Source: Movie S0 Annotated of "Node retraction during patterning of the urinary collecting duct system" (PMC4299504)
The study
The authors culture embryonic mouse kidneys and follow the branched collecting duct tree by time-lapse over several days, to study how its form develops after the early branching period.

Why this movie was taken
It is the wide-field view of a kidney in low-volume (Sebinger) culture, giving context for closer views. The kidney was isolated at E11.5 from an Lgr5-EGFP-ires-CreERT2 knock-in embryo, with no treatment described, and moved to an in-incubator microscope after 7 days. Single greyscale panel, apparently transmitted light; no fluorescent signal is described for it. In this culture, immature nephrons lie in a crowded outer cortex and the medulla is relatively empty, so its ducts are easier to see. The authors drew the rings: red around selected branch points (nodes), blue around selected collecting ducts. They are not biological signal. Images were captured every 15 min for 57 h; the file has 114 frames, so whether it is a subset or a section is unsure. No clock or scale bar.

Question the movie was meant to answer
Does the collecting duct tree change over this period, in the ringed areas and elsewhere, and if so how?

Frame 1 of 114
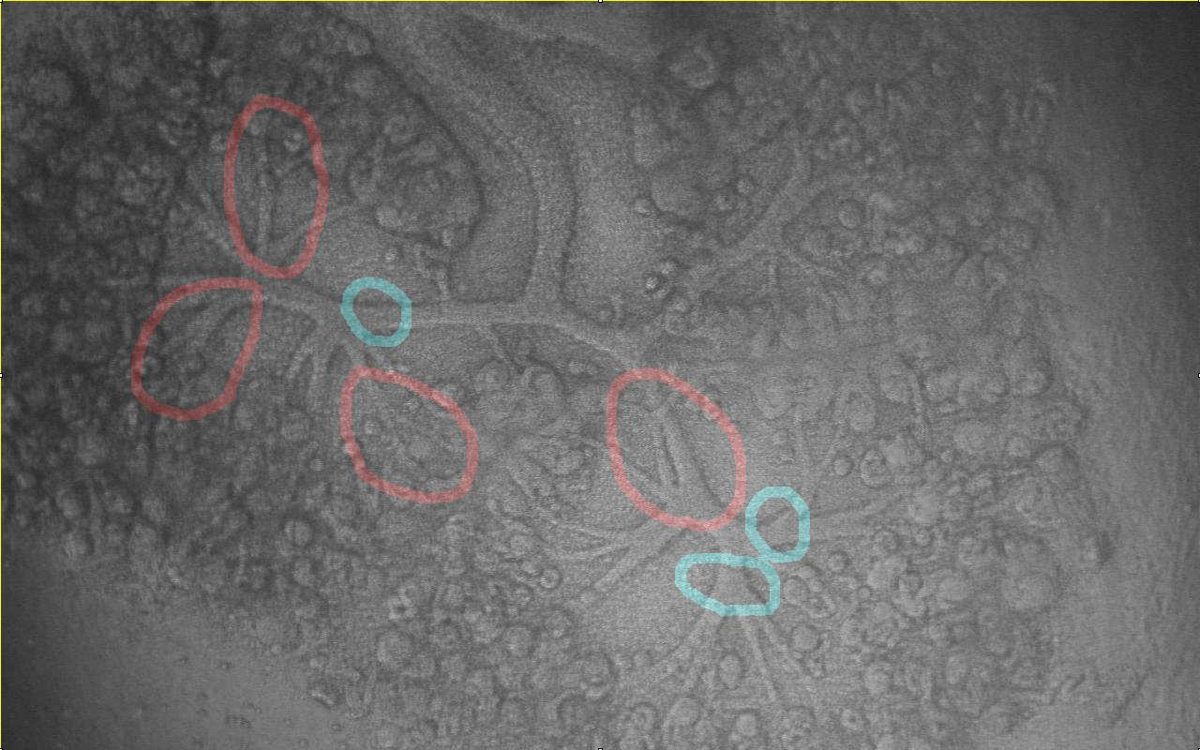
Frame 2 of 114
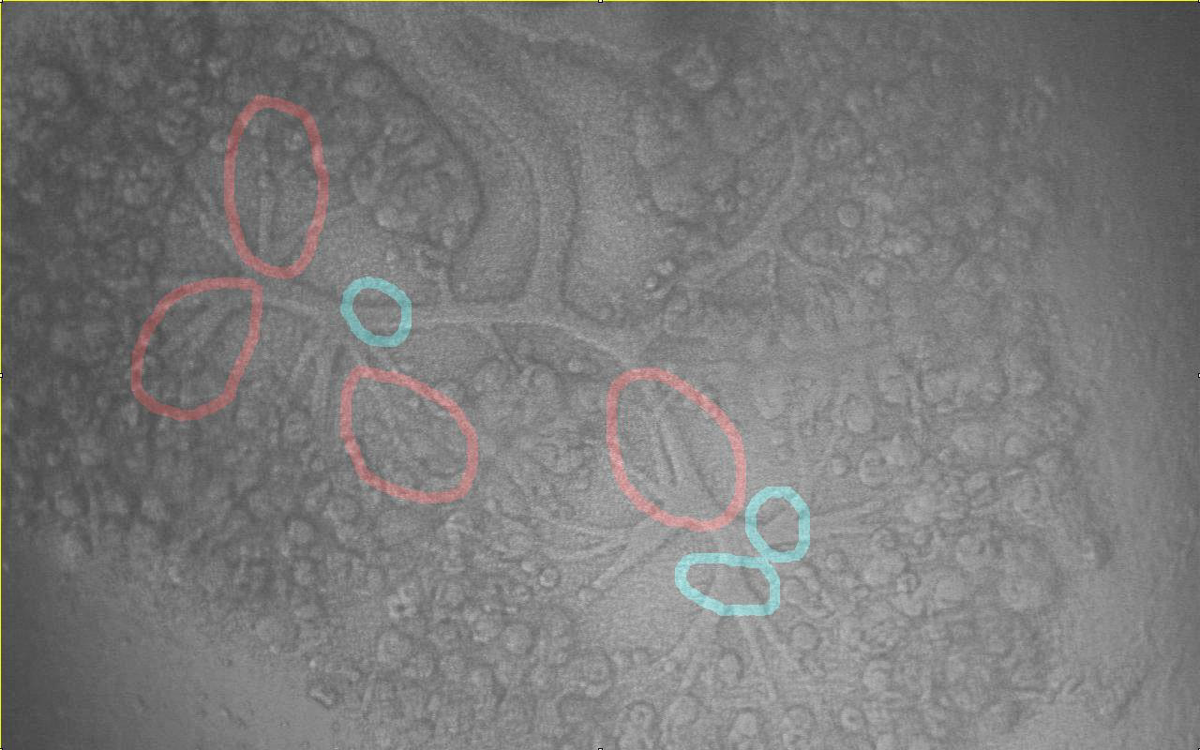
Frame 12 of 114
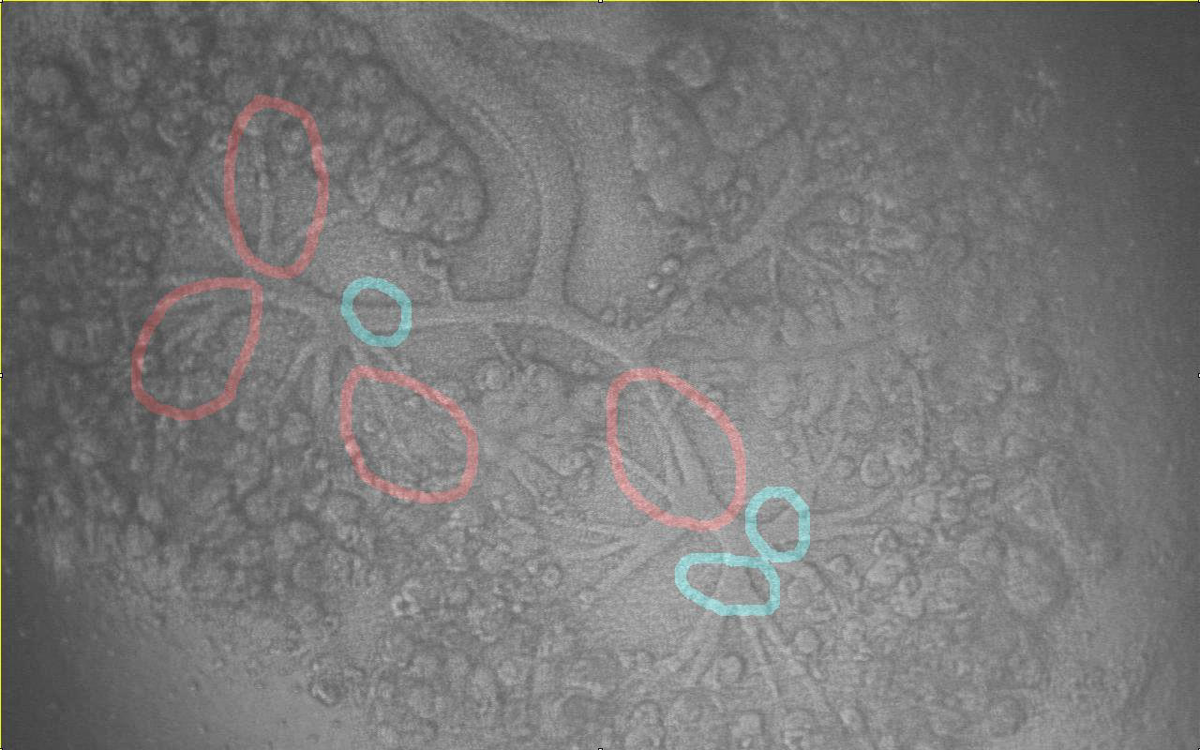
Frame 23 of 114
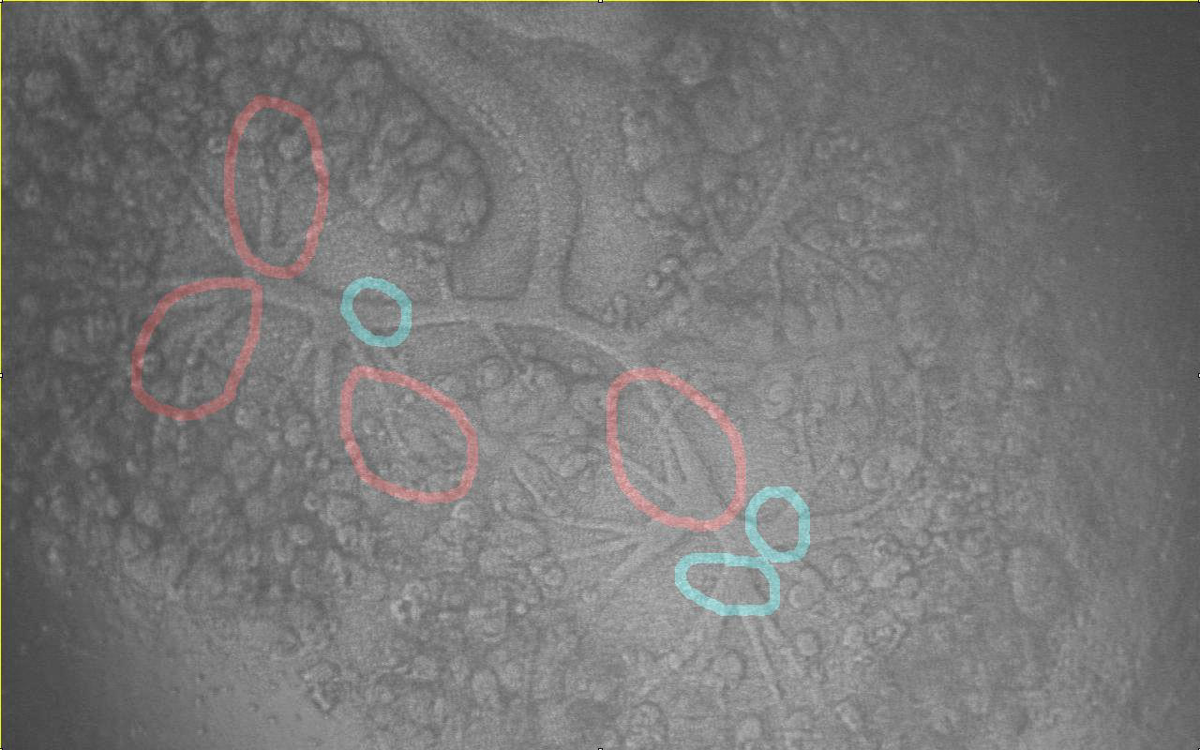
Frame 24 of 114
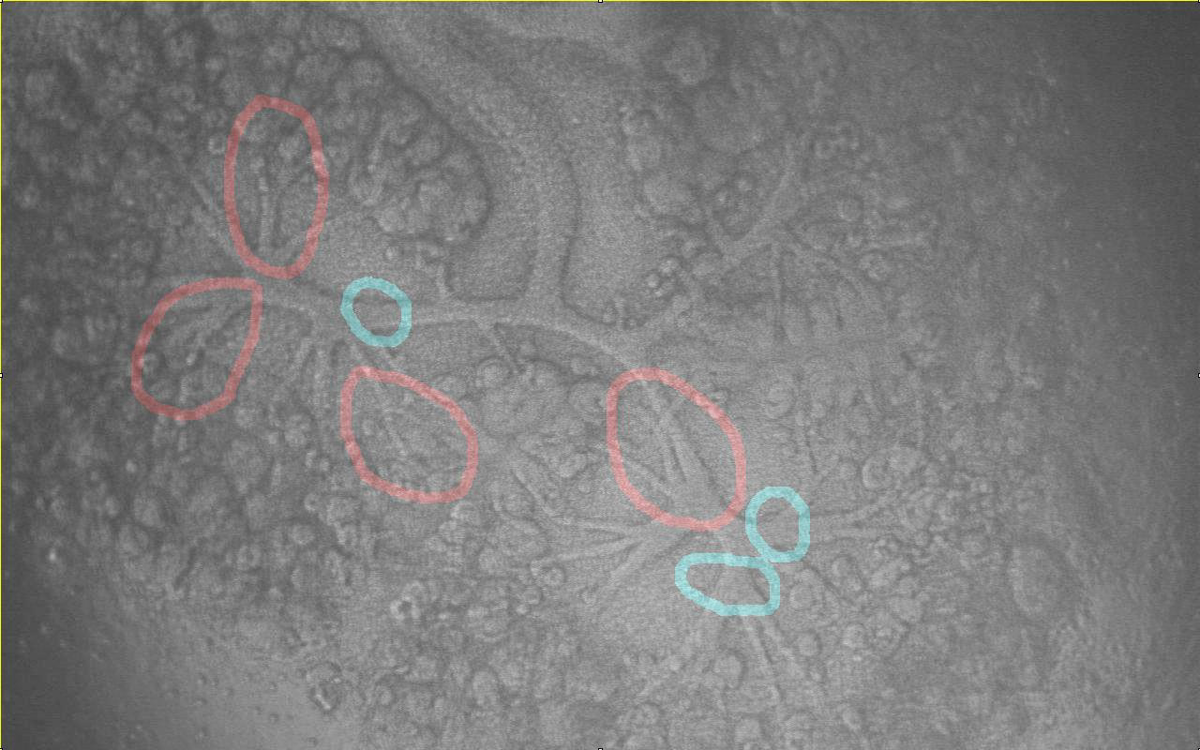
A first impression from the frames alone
Established branch points retreat toward the parent duct, turning a stemmed Y into a near V. Seen: in the node by the ureter-side lobes, the stem below the fork shortens gradually to about half its starting length by frame 99, while nearby landmarks keep their spacing. A slender duct in the large node also loses stem. Established knowledge: branching makes a bifid tree, whereas mature collecting ducts converge many to one place. Inference: moving an existing fork down its stem could turn serial forks into a multi-duct convergence without new branching or duct fusion. The mechanism is unknown: cells could move from stem into daughters or into the parent, the stem could be absorbed as the parent widens, or the daughters could zip apart along a shared wall.

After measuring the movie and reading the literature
Kidney duct forks slide down their stems
In one cultured mouse kidney, two of two checked duct forks moved down toward the parent duct, so a Y became nearly a V; this is the very finding the source paper was written to report.

True three-dimensional stem length cannot be tested in this film, nor can the cell mechanism. What can be tested is movement in projection, and there the first reader was right.

The young collecting duct tree is a set of successive forks, whereas mature medullary ducts run nearly parallel and converge near the pelvis. In one cultured kidney, two of two forks named in the finding moved toward their parent duct. The ureter-side fork goes from about y 183 (by eye) to 220, so its distance to the arm landmark falls from about 81 to 45 px. Two cortical bodies move only 9-14 px the same way and keep their spacing. Blurring the images moves this fork up, never down, so focus loss cannot produce the change. The slit beside the slender duct shortens from 63 to 29 px. Two of two comparison forks on the other side of the large node do not retract.

Several measurements weaken the numbers. The fork tracker failed in the first 20 frames. Measured to the stem's own crotch, the tracked ratio is 0.73 rather than 0.56. That crotch and the hub's lower edge both drop by about 20 px, so a widening parent probably takes in part of the stem. A third of the slit's loss is at its base, some slit readings break the trend, and no blur control was run there.

One independent kidney, in another culture system, looks the same by eye, but I could not measure it reliably; the authors did. The other Sebinger films are the same kidney.

The best explanation is retraction of an established branch point. The link to duct convergence in the animal is inference, and the authors warn that culture itself might contribute.

None of this is new. "Node retraction" is the source paper's title and central result. Its Figs 1 and 2 mark, plot and skeletonise the ureter-side node, and Fig. 3 marks the slender duct's fork. The supplementary guide says the red rings mark retracting nodes. Fig. 6 simulates the convergence argument, and the Discussion already considers absorption into the pelvis and pillar splitting. Six searches found no later direct report. The finding is a correct rediscovery; its extra mechanisms remain untested.

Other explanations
1. Stem absorbed by a widening parent: about 40% as a contributor, 5% as sole cause. For: base crotch and hub edge drop about 20 px; the paper reports wider downstream ducts. Against: the ureter-side fork itself moves about 36 px in the image, and 22-27 px relative to the two cortical bodies.

2. Stem tilt or z change: about 8%. Against: gradual, and comparison forks in the same kidney do not shorten. The deciding test, a z-stack, cannot be run.

3. Focus loss: about 2% for the ureter-side fork (blur goes the other way); about 15% as a contributor for the slender duct, where no blur control was run.

4. Drift: under 2% (landmarks).

5. Pillar splitting as in vessels: the paper saw no pillars and I saw none; weakly tested at this resolution.

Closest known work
PMC4299504 (opened, the source; the only paper opened): same kidney, same two nodes, same conclusion and same convergence argument. What is left as new: nothing biological, only my landmark, blur and slit checks.

Not opened, search abstracts only: PMC3219680 (Cer1 and organisation of the ureteric tree), PMC4448276 (branch-tip self-avoidance), PMC6115188 (ureteric branching and nephron formation). None describes movement of an established fork in its abstract as shown.

Djonov et al. 2002 (vessel branch remodelling by pillars) is known here only through the source's Discussion.

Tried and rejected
- Drift: rejected by landmark tracks.
- Blur at the ureter-side fork: rejected by the blur control.
- Automated fork position in frames 4-20: unreliable, replaced by eye readings.
- Template tracking of the slender duct's crossing: mixes duct and arm and gives 12 px only; slit height used instead.
- S0, S1 and S2 as repeats: rejected, same kidney.
- My own length measurement in Movie S5: tried on enlarged frames, not reliable because structures overlap.
- Wide crop in a check: overexposed, not used.
- Later reports of node retraction: six searches, none found.

